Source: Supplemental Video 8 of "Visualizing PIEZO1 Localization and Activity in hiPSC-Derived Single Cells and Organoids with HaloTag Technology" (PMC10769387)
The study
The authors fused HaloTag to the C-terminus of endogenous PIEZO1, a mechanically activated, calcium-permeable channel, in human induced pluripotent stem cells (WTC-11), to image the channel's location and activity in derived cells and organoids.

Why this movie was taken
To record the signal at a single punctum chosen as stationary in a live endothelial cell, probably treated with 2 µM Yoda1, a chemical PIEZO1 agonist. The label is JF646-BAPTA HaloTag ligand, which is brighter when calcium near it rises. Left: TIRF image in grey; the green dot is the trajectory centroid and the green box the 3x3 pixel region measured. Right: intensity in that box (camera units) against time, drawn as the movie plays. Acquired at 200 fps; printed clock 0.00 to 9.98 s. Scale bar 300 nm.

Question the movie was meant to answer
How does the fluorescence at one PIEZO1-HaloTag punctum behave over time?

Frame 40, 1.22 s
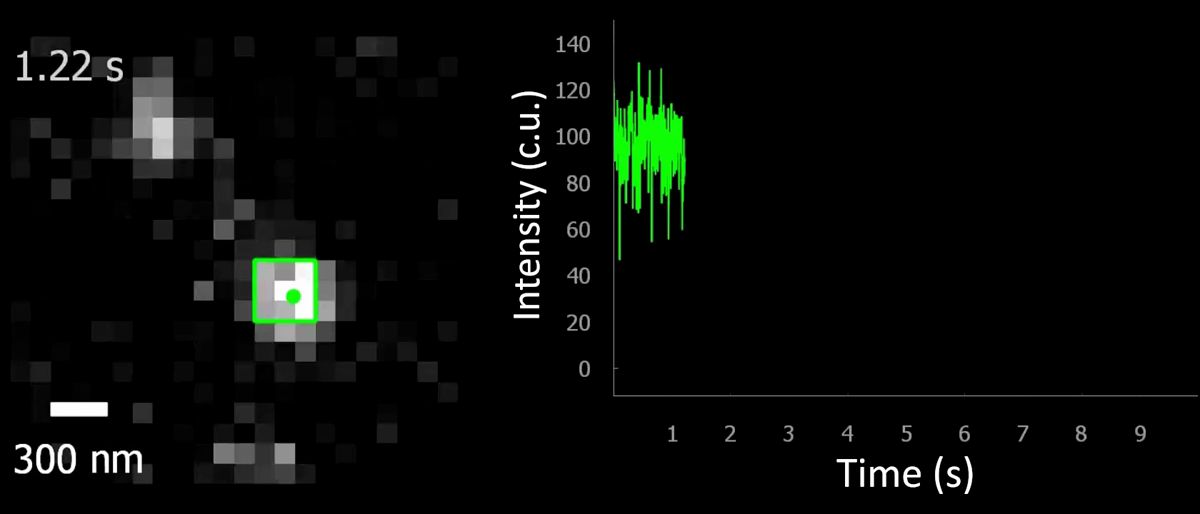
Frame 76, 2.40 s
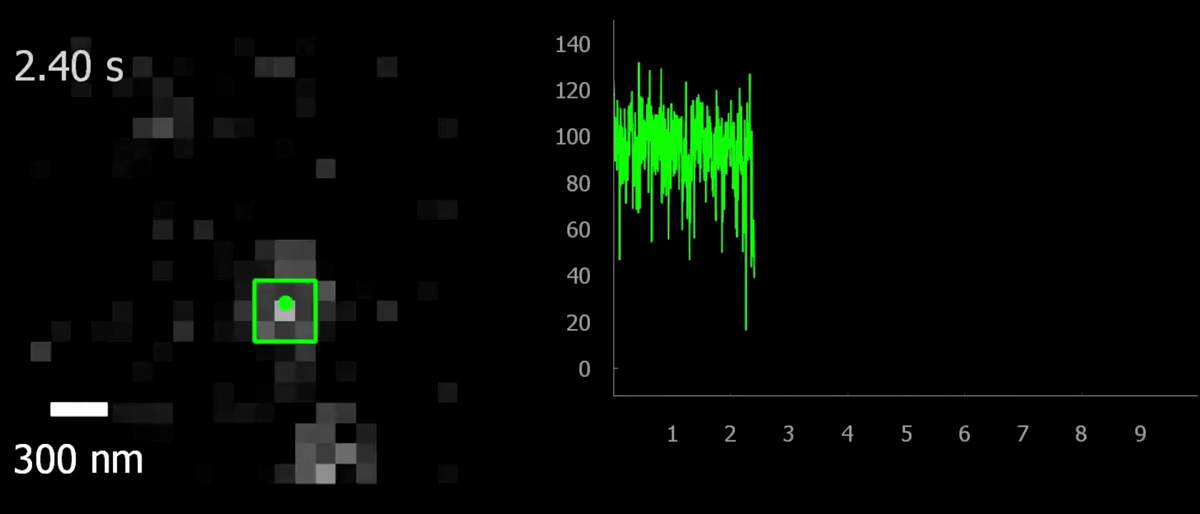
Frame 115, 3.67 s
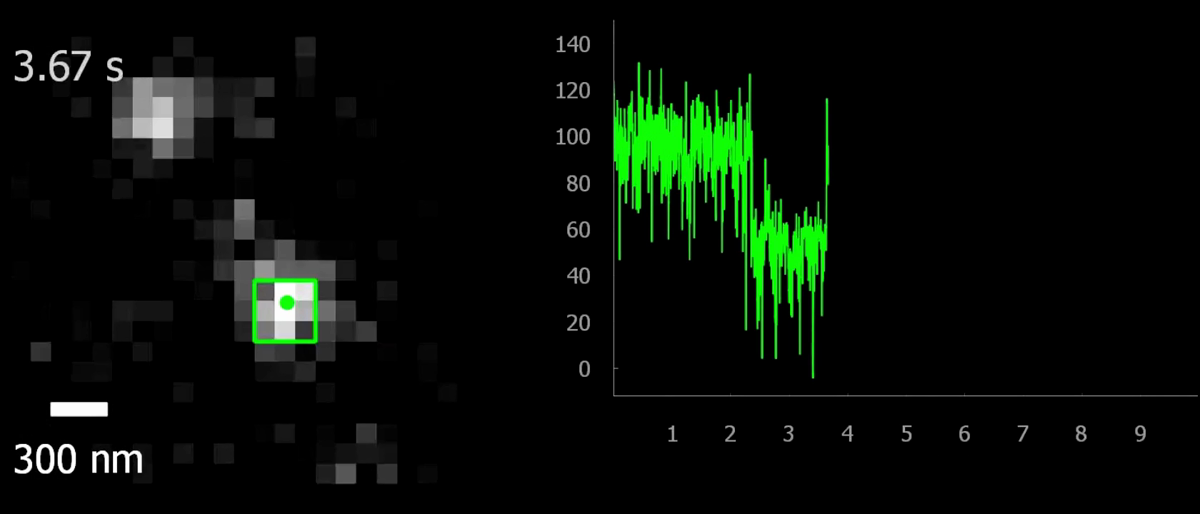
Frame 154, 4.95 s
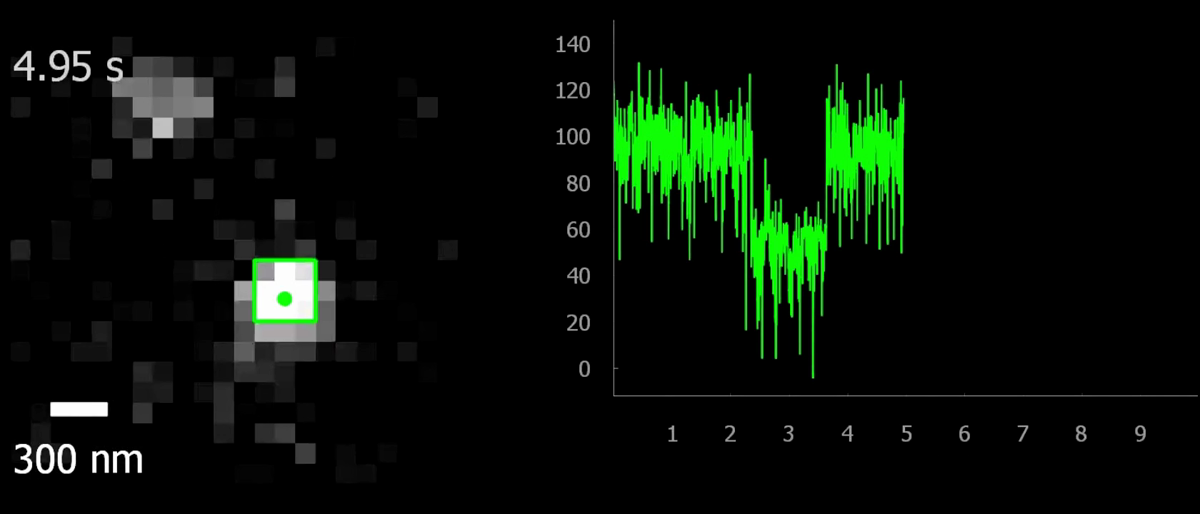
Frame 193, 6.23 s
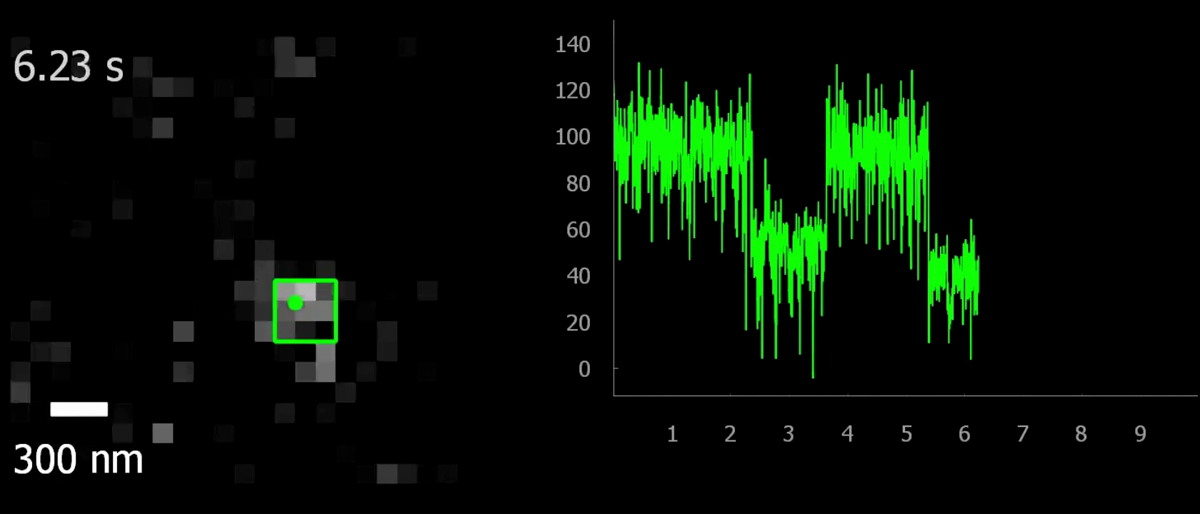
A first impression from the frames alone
From the high state, both apparent sources go dark together only at the two moments when a long low state begins. Seen: most dips from about 95 units stop near 45-60, as if one of two sources blinked. The two exceptions are about 17 units near 2.26 s, about 0.1 s before the first long low state, and about 10 units at 5.38 s, at the start of the second. A near-dark event at about 6.79 s (from the low state) also comes just before the jump up at 6.87 s. A deep dip seems to precede the final loss at 8.2 s, though this one is harder to read. Inference: independent sources should rarely go dark together, and should not do so preferentially at switches. The sources may be coupled. Two dyes on one trimer could interact, with a dark dye quenching its partner, or one molecular event such as a pore conformational change could disturb both before one recovers. Low states themselves contain several dips to zero that are not followed by a switch, and only two high-state events are available, so chance is possible.

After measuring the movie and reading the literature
Double blackouts near switches may be chance blinks
A glowing PIEZO1 spot goes almost dark close to two switches to half brightness, but full blackouts are common without a switch, so the timing gives no good evidence that its light sources are linked.

The punctum behaves as if it holds at least two light sources. The claim is that they go dark together only when a long low state begins. That is partly seen, but the inferred coupling is not supported.

Both blackouts are real in the image. In the digitised trace, 26 of 27 high-state dips stop at 37-72 units, and 1 of 27 is nearly dark, at 2.26 s. The 5.38 s event goes from the high level to 11 and straight to about 40. It is the first moment of the low state, when only one source needs to blink. So there is one joint blackout inside the high state.

Deep dips are common in low states, 16 in 3.63 s, and most lead to nothing. Against random placement, deep dips are not significantly concentrated before or at switches: 2 of 12, 2 of 16 or 3 of 19, depending on threshold (p=0.21-0.37). The test is weak with six switches. Elsewhere, one deep high-state dip in media-10 recovers, and one Yoda1 trace in Supplemental Figure 10 drops to about zero and stays bright for some 4 s afterwards.

Some measurements go against plain independence. From dip counts I expect 0.08 joint events and a 7% chance of one or more; my looser rates gave 19-41%. A neighbour about 1.2 um away dims at both long low onsets, weakly and briefly at 2.40 s and strongly at 5.38 s (p=0.005 with a test chosen after looking). Without 5.38 s the overall link disappears (p=0.47). The neighbour does not dim at 2.26 s, and the main spot recovers near 6.95 s while the neighbour stays off. A shared calcium, membrane or focus cause is therefore possible for the onsets, but untested.

The mechanism is also untested. The authors suggest two or more channels per punctum. A later preprint found that JF646-BAPTA itself blinks dark over fast and second-long times in saturating calcium, and said published PIEZO1 events fit this. The source's fixed monomer control looks mostly steady in high calcium, which argues against frequent dye blinking. This movie cannot choose between dye and channel.

I hold largely independent sources plus chance timing at about 60%, for this one punctum only. What remains new is small: no demonstrated clustering, and an unexplained coincidence with a neighbour. Raw traces of many puncta and a calcium-insensitive dye would decide.

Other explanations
(1) Shared local or optical cause (calcium, membrane height, focus) for the low onsets: about 20%. For: the neighbour drops at 2 of 2 low onsets (same-spacing shift p=0.005) and the signed sum over all 6 switches is high (p 0.003 or below); haze and background also pass (p<=0.007). Against: the neighbour step at frame 76 alone is ordinary (7-9% of frames are as low); without 5.38 s the covariance disappears (p=0.47); the bottom spot shows no significant response (p=0.11-0.64); the spots recover at different times; main returns near 6.95 s without the neighbour; 2.26 s is not shared. Tests were chosen after looking.
(2) One channel closing darkens all its dyes together: about 10%. For: the authors argue its three dyes respond almost simultaneously. Against: 26 of 27 high-state dips are not full, unless the spot holds two channels.
(3) Coupled dyes on one trimer or quenching: about 7%. For: the mildly low chance estimate (7%) for the one joint event. Against: only 1 in-state event, no clustering, counterexamples in checks.
(4) Blank frame, illumination blink or box error for the blackouts: about 3%. The image itself is dark at the spot; the neighbour is unchanged at 2.26 s; the bottom spot is unchanged at 5.38 s.

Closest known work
PMC13192893 (passages opened), nearest: the same dye and tag on Orai1 blinks to a non-fluorescent state; it says events in the published PIEZO1-HaloTag study are consistent with blinking, and that large fluctuations are probably simultaneous stochastic blinking of multiple dyes. Differs: another channel, slower sampling, no test of joint-dark timing at switches in the passages read. LEFT AS NEW: only this timing question in one punctum, where the answer is no evidence of clustering, plus the unexplained neighbour coincidence.
PMC12217361 (passages opened): published source paper; levels attributed to possible clusters; lists Movie 8 as an immobile Yoda1 punctum.
PMC8555984 (passages opened): Piezo1 gating independent by patch clamp; calcium-mediated cooperativity not ruled out.
PMC11007442 (passages opened): Piezo1 subconductance states, another source of mid levels.
PMC9531946 (abstract only): a rhodamine dye can reactivate a near one; coupling is possible but in the opposite direction.

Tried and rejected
Separating the emitters by position: a centroid shift of about 0.6 pixel between the first two low states fell to 0.1-0.3 pixel with Gaussian fits and local background, similar to differences between halves of a state; sources not resolved.
High-state dips shared with the neighbour: no (97 versus 96, p=0.96, 6 dips).
My first statement that the neighbour link was one event only was too strong: a check shows dimming at both low onsets, though the first is weak.
Sample-by-sample idealisation: impossible, as the drawn line merges 3-4 samples per column and about 1 raw frame in 6.5 is shown. Display values clip in the bright spot, so images give timing, not linear intensity.

